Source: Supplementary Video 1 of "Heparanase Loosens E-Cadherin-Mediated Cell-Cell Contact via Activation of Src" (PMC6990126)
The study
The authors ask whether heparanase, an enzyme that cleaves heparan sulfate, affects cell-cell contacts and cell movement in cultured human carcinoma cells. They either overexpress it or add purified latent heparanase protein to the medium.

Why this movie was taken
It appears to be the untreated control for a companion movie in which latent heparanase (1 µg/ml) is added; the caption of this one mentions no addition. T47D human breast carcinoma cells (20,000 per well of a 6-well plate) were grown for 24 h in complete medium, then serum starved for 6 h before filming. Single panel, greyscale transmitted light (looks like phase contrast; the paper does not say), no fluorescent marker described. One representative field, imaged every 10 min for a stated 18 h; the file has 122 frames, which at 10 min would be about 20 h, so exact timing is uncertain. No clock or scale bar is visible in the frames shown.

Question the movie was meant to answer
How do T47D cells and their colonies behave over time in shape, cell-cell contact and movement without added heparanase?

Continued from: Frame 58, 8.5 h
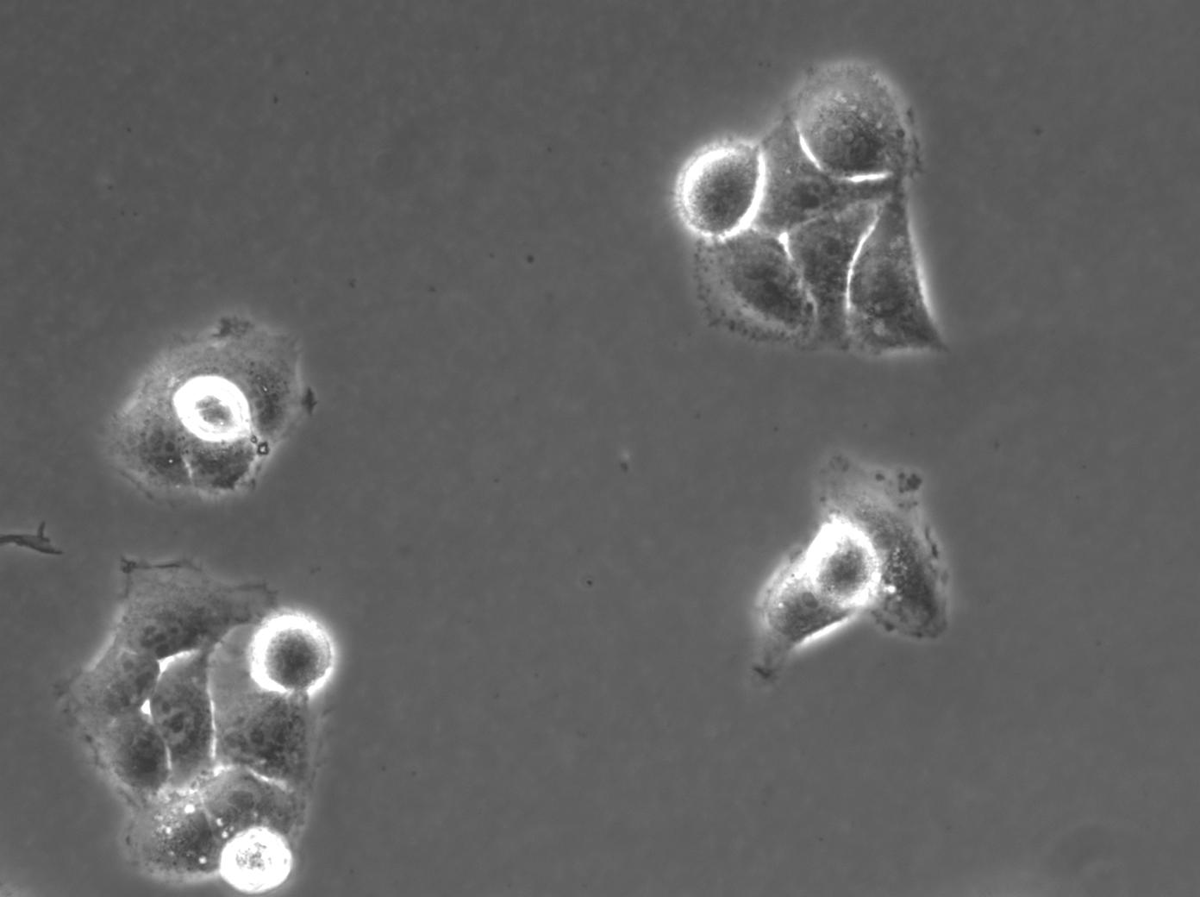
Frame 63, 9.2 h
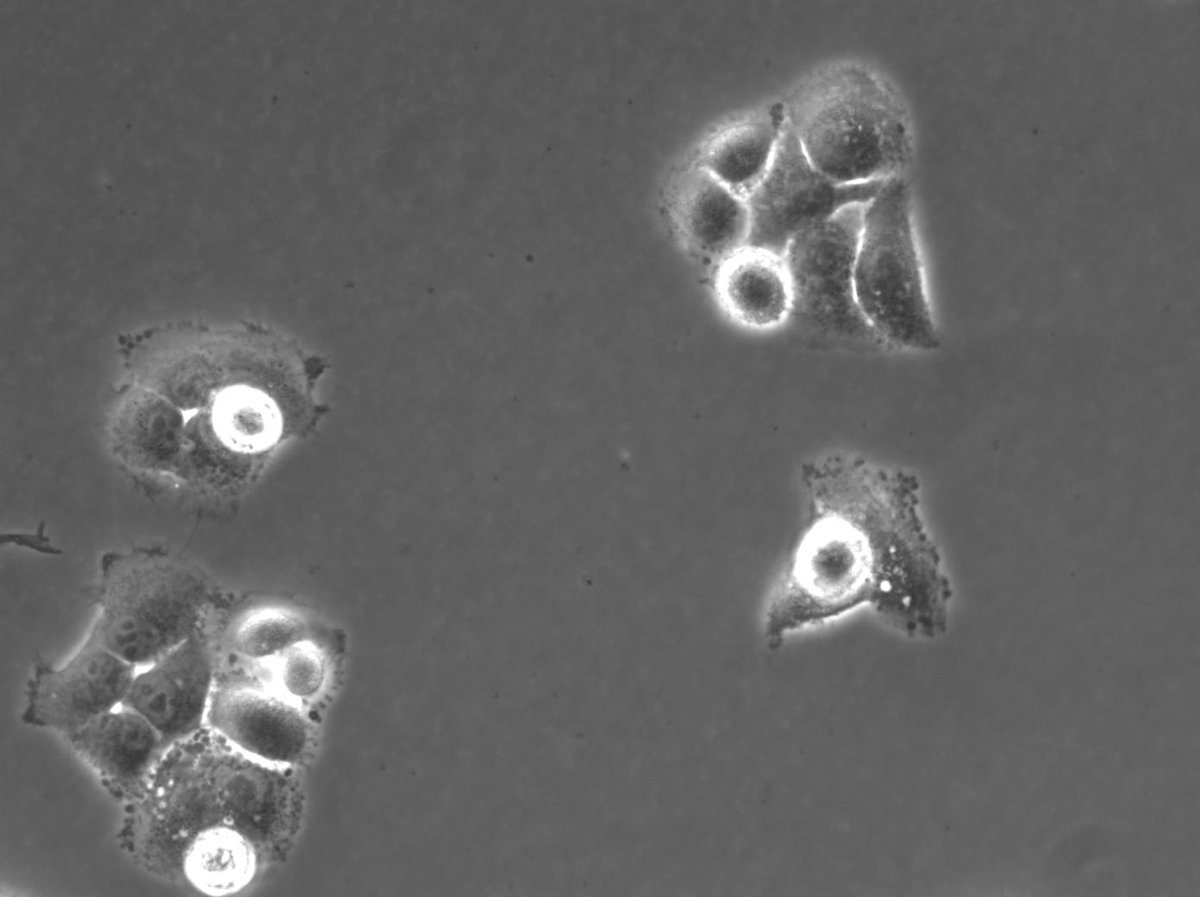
Both suspected mitoses finish, and their daughters stay in the islands. In the six-cell island, the left cell elongates by 8.8 h, probably as the anaphase spindle lengthens, and blebs violently by 8.9 h. Two daughters are distinct at 9.1 h and flattened by 9.2 h, with bright seams between them and their neighbours. The lower-left island's rounded cell splits at 8.9 h into two blebbing bodies, which begin spreading by 9.2 h. Rounding to division takes under an hour, so serum withdrawal has not stopped cells already committed to dividing.

The cell below the new six-cell-island daughters rounds from 8.9 h into a sphere, probably the next mitotic entry. The cell below the other pair only thickens, so contraction or crowding is equally plausible.

The trio's central cell becomes more spherical and refractile without dividing; mitosis remains possible. The smallest island's oval cell becomes rounder and shifts sideways, exposing a cleft between the flat cells, which supports its weak footing.

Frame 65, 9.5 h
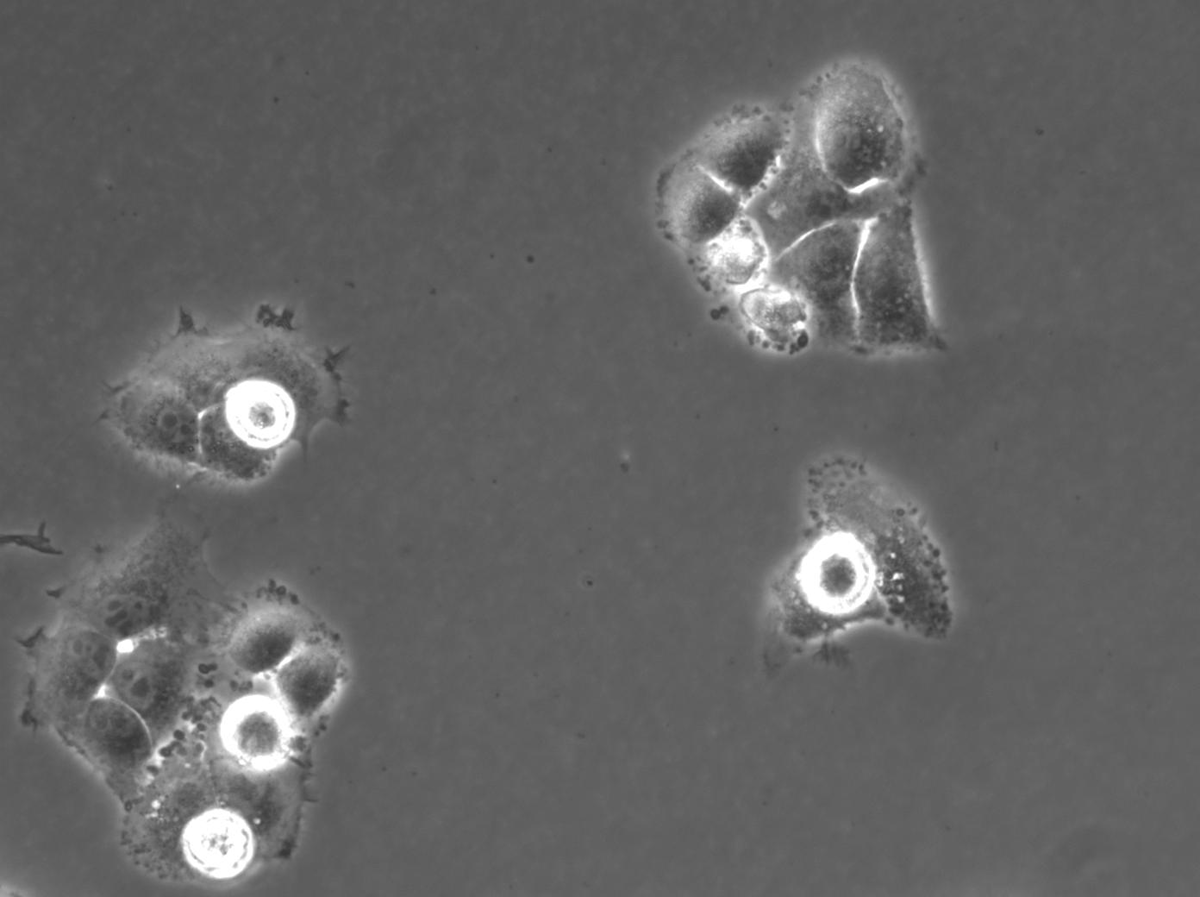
The mitotic entry I inferred in the six-cell island is confirmed: its lower-left sphere becomes two violently blebbing bodies by 9.4 h, and these separate more clearly by 9.5 h while still touching the island. Neighbouring cells thus divided within about half an hour of each other, perhaps by chance or shared ancestry.

In the lower-left island, the newest daughters flatten and meet along a bright seam. The cell below them, which had only thickened, is a sphere by 9.4 h, making mitosis more likely than crowding. It has not divided yet. Beaded material beside it may be retraction fibres or neighbours' ruffled edges.

The same island's upper cell sends a broad, thin protrusion toward the smallest island, nearly bridging the gap; whether they touch is unclear. In the smallest island, the cleft between flat cells narrows to a seam, so they reseal beneath the persistent round cell.

The trio's central cell is now spherical but undivided, while its lower-left partner again shortens its tail, leaving faint fibres.

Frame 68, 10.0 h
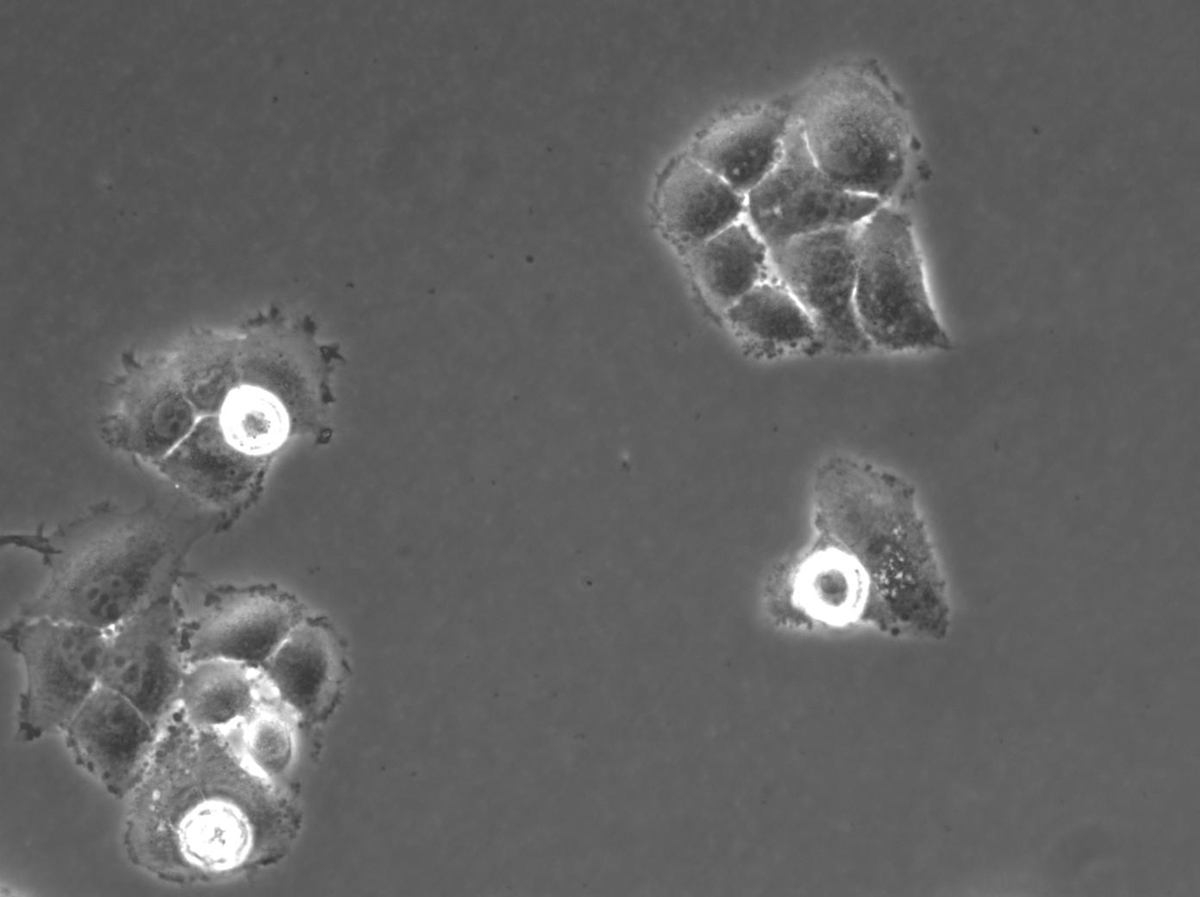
The suspected mitosis in the lower-left island is confirmed. Its spherical cell holds its shape through 9.7 h, becomes two violently blebbing bodies by 9.8 h, and by 10.0 h the upper daughter is smooth and flattening while the lower remains thicker. Blebbing thus subsides within about 10 min, probably as the actin cortex regains control and adhesions reform. The older sisters above keep spreading around them, and the bright clefts among the four earlier daughters shrink to thin seams, consistent with maturing contacts.

In the upper island, now eight cells, the newest daughters flatten by 9.7 h and form borders with their neighbours.

The smallest island's lower cell advances a ruffled margin from 9.8 h toward the lower-left island's upper cell, and by 10.0 h they seem to touch or overlap. Islands may therefore merge by mutual spreading, though no clear junctional seam shows.

The trio's central cell stays spherical and undivided, making a normal, brief mitosis less likely, as its lower-left partner pulls in again.

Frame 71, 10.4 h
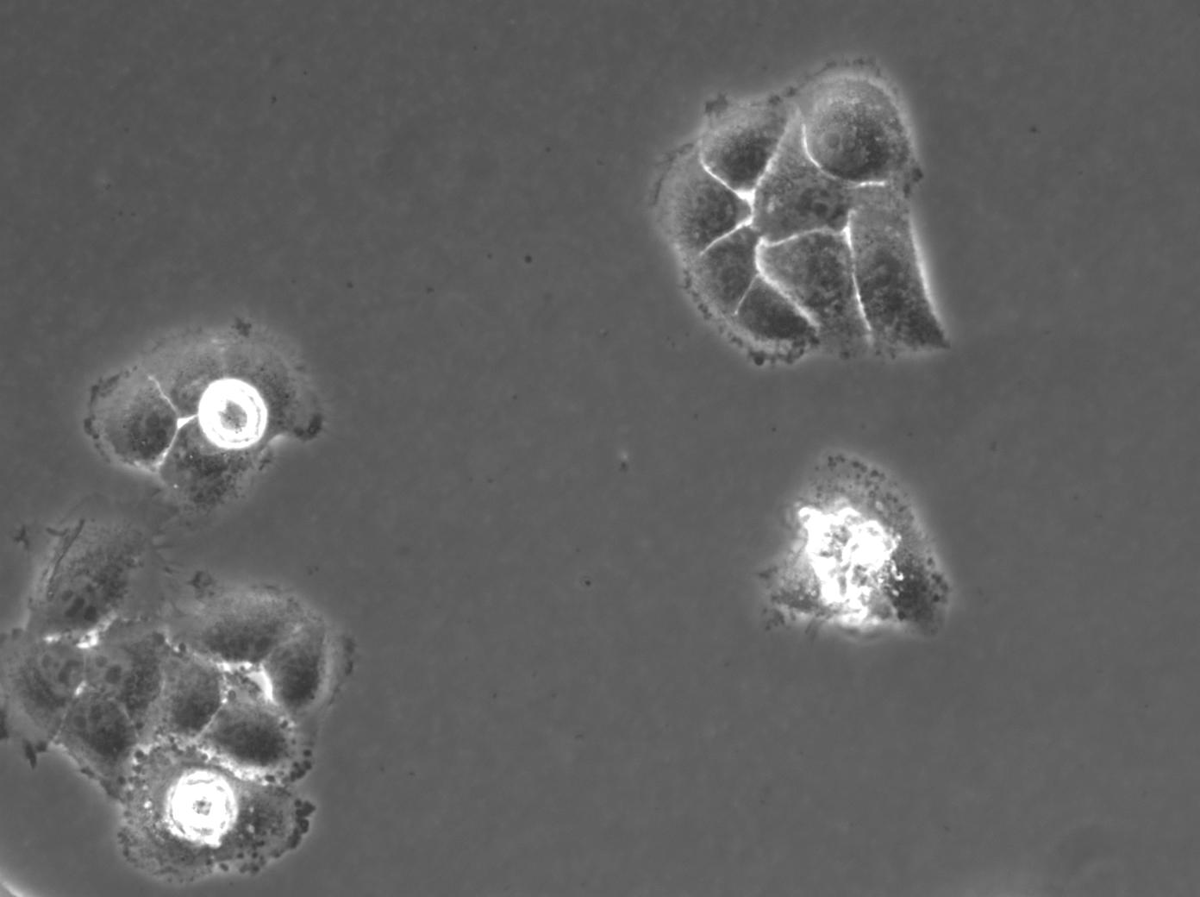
The trio's central cell changes abruptly from a stable sphere to vigorous cortical blebbing. It stays smooth through 10.1 h, roughens at 10.3 h, and by 10.4 h is a wide, bubbling mass over its neighbours. Blebs this violent accompanied every confirmed division here, so cytokinesis after a slow mitosis is now more plausible than I suggested at 10.0 h. Apoptosis would look similar, as no two daughters are distinct yet.

In the lower-left island, the newest daughters are both flat by 10.1 h and share a sharp seam by 10.4 h. A cleft between them and their older neighbours narrows as they spread. The upper island's beaded gaps likewise become thin, continuous seams, while its top cell grows rounder and more domed, possibly preparing for mitosis.

The contact between the two left islands did not hold: the smallest island's lower cell draws back at 10.1 h and re-extends by 10.4 h. Touching margins had probably not built a strong junction.

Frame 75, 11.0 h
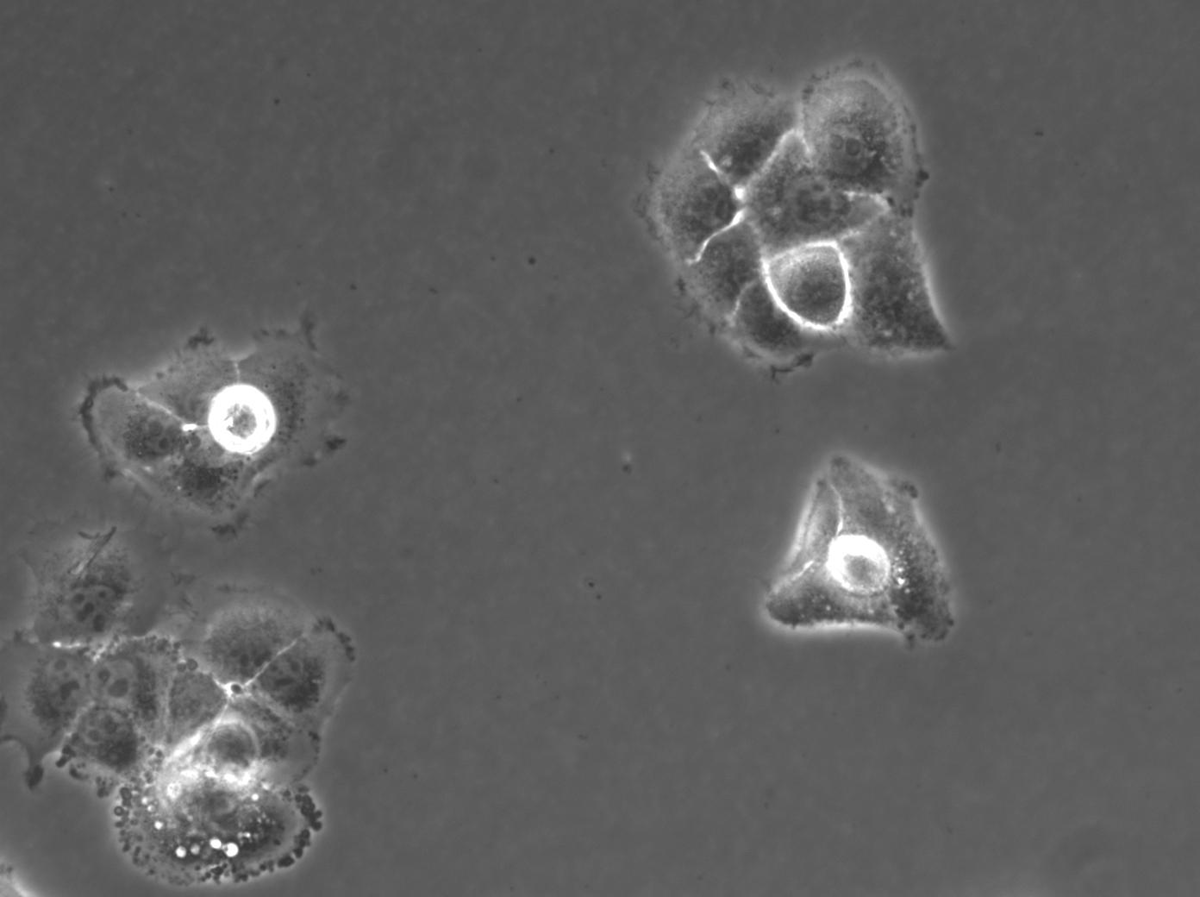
The trio's central cell completes cytokinesis, settling the question of apoptosis: its blebbing mass resolves into two adjoining bodies by 10.6 h. One daughter flattens against the left-hand cell by 10.9 h, with a seam marking its new border. The other stays round and refractile, so the sisters regain adhesion at different rates.

The old refractile cell in the lower-left island loses its sphere abruptly between 10.9 and 11.0 h, leaving a dim, hazy dome over the sheet. Given its long decline, membrane rupture is most likely, although sudden respreading is possible. The flat cytoplasm beneath already held bright vesicles; larger droplets show at its outer edge by 10.9 h and more are exposed once the sphere is gone, so some predate the collapse. Beside it, the cleft among the newer daughters opens and closes, ending as a small junctional node.

In the upper island, a lower cell tightens within bright borders from 10.9 h, perhaps entering mitosis, while the domed top cell flattens, weakening my earlier prediction. The smallest island's left cell rounds at 10.7 h and respreads by 10.9 h without dividing, probably a brief contraction.

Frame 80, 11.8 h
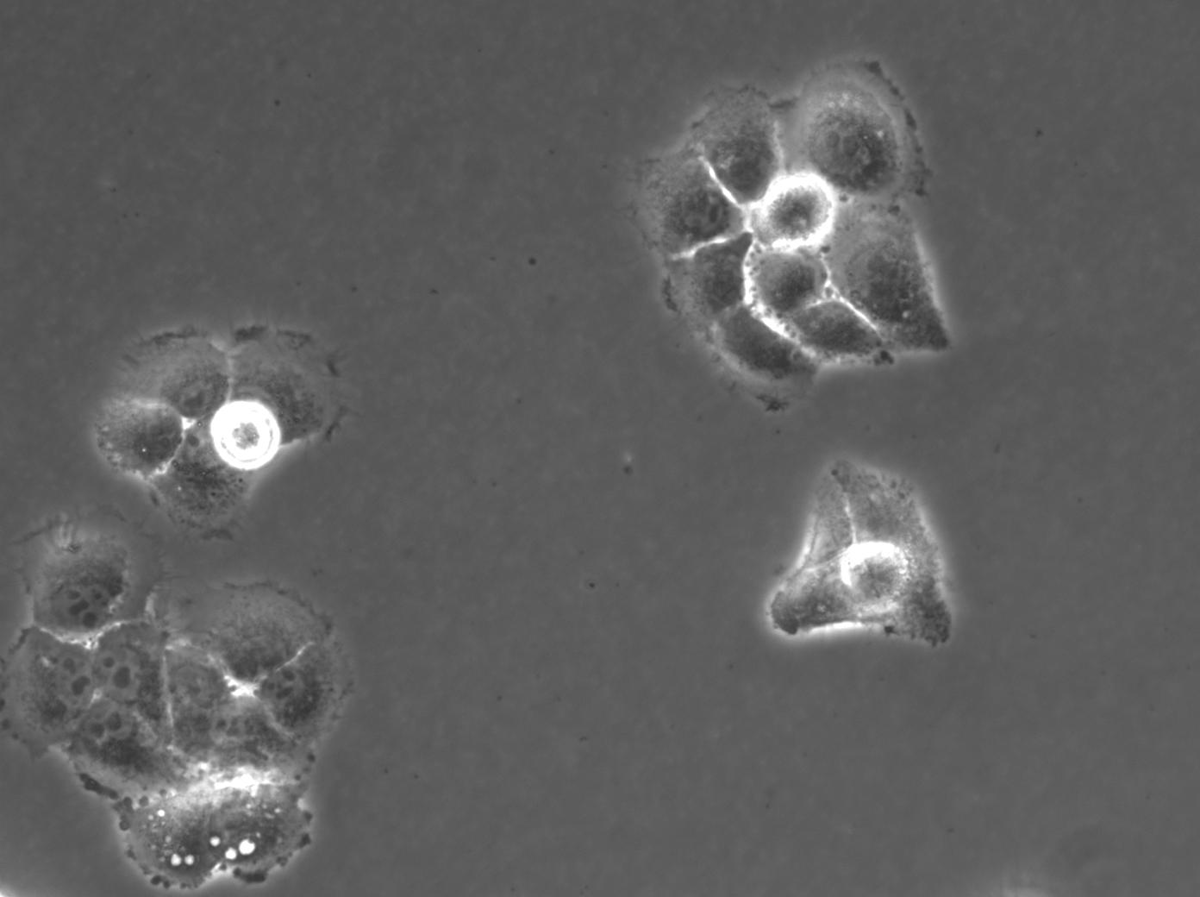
The upper island's lower cell confirms its suspected mitosis: it rounds by 11.2 h, becomes two blebbing bodies at 11.3 h and has smooth daughters by 11.5 h. Both flatten into the sheet, bringing the island to nine cells, with beaded borders that probably mark contacts still forming. The central cell above them then tightens from a flat polygon to a sphere between 11.5 and 11.8 h. This is probably another mitotic entry, although pressure from the respreading daughters could contribute.

The trio's slower daughter now loses its bright rim on one side, consistent with delayed flattening.

In the lower-left island, the dim dome collapses into a bright, irregular band along the edge of the sheet. The flat region below still holds just two cells, with a thin seam between them at 11.3 and 11.6 h, so no extra cell has visibly respread and rupture of the refractile cell fits best. Large droplets sit inside both of the pair, so they may be engulfed remains, though the cells' own vesicles remain possible.

The two left islands remain separate as their facing margins withdraw. Four flat cells now surround the smallest island's persistent sphere, the number expected if two of its original three cells divided once each.

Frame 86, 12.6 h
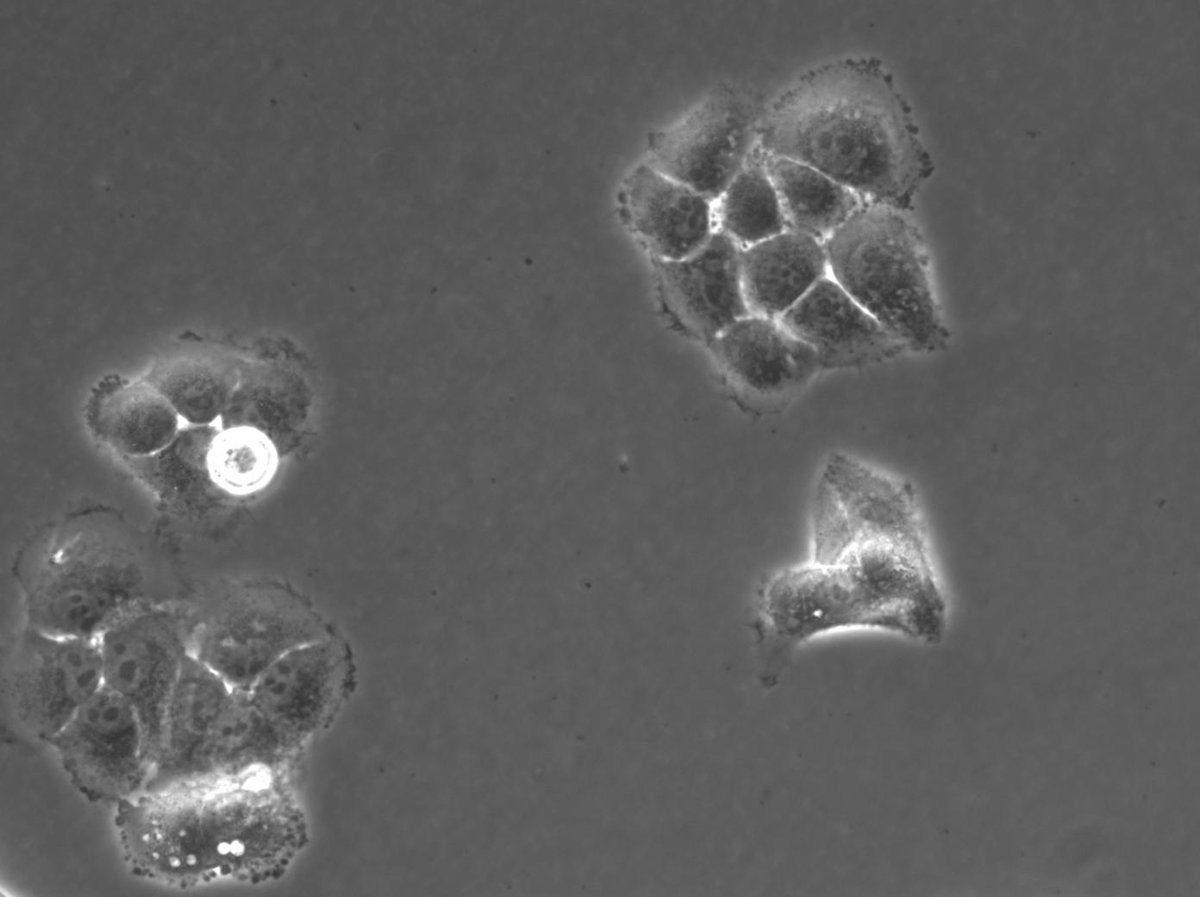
The upper island's central sphere was a mitotic cell, so pressure from neighbours was not the main cause of its rounding. It holds its shape at 11.9 h, becomes two blebbing bodies by 12.0 h, and its daughters thin out after 12.3 h into flat polygons by 12.5 h. Enclosed by neighbours, they turn their beaded, vesicle-like gaps into thinner seams, bringing the island to ten cells. The previous daughters' beaded borders have also become mostly smooth lines, which fits contacts maturing within about an hour, probably as cadherin adhesion rebuilds.

In the trio, the slower daughter finally loses most of its refractile dome, confirming delayed respreading, while the lower-left cell sends out a thin tail again.

The smallest island contracts as its right cell withdraws after 12.3 h, and clefts open between the flat cells without separating them. The persistent sphere stays unspread. The droplets stay inside the two bottom cells of the lower-left island, favouring vesicles or engulfed remains over loose debris, while a bright mass still lies along their border with the sheet.

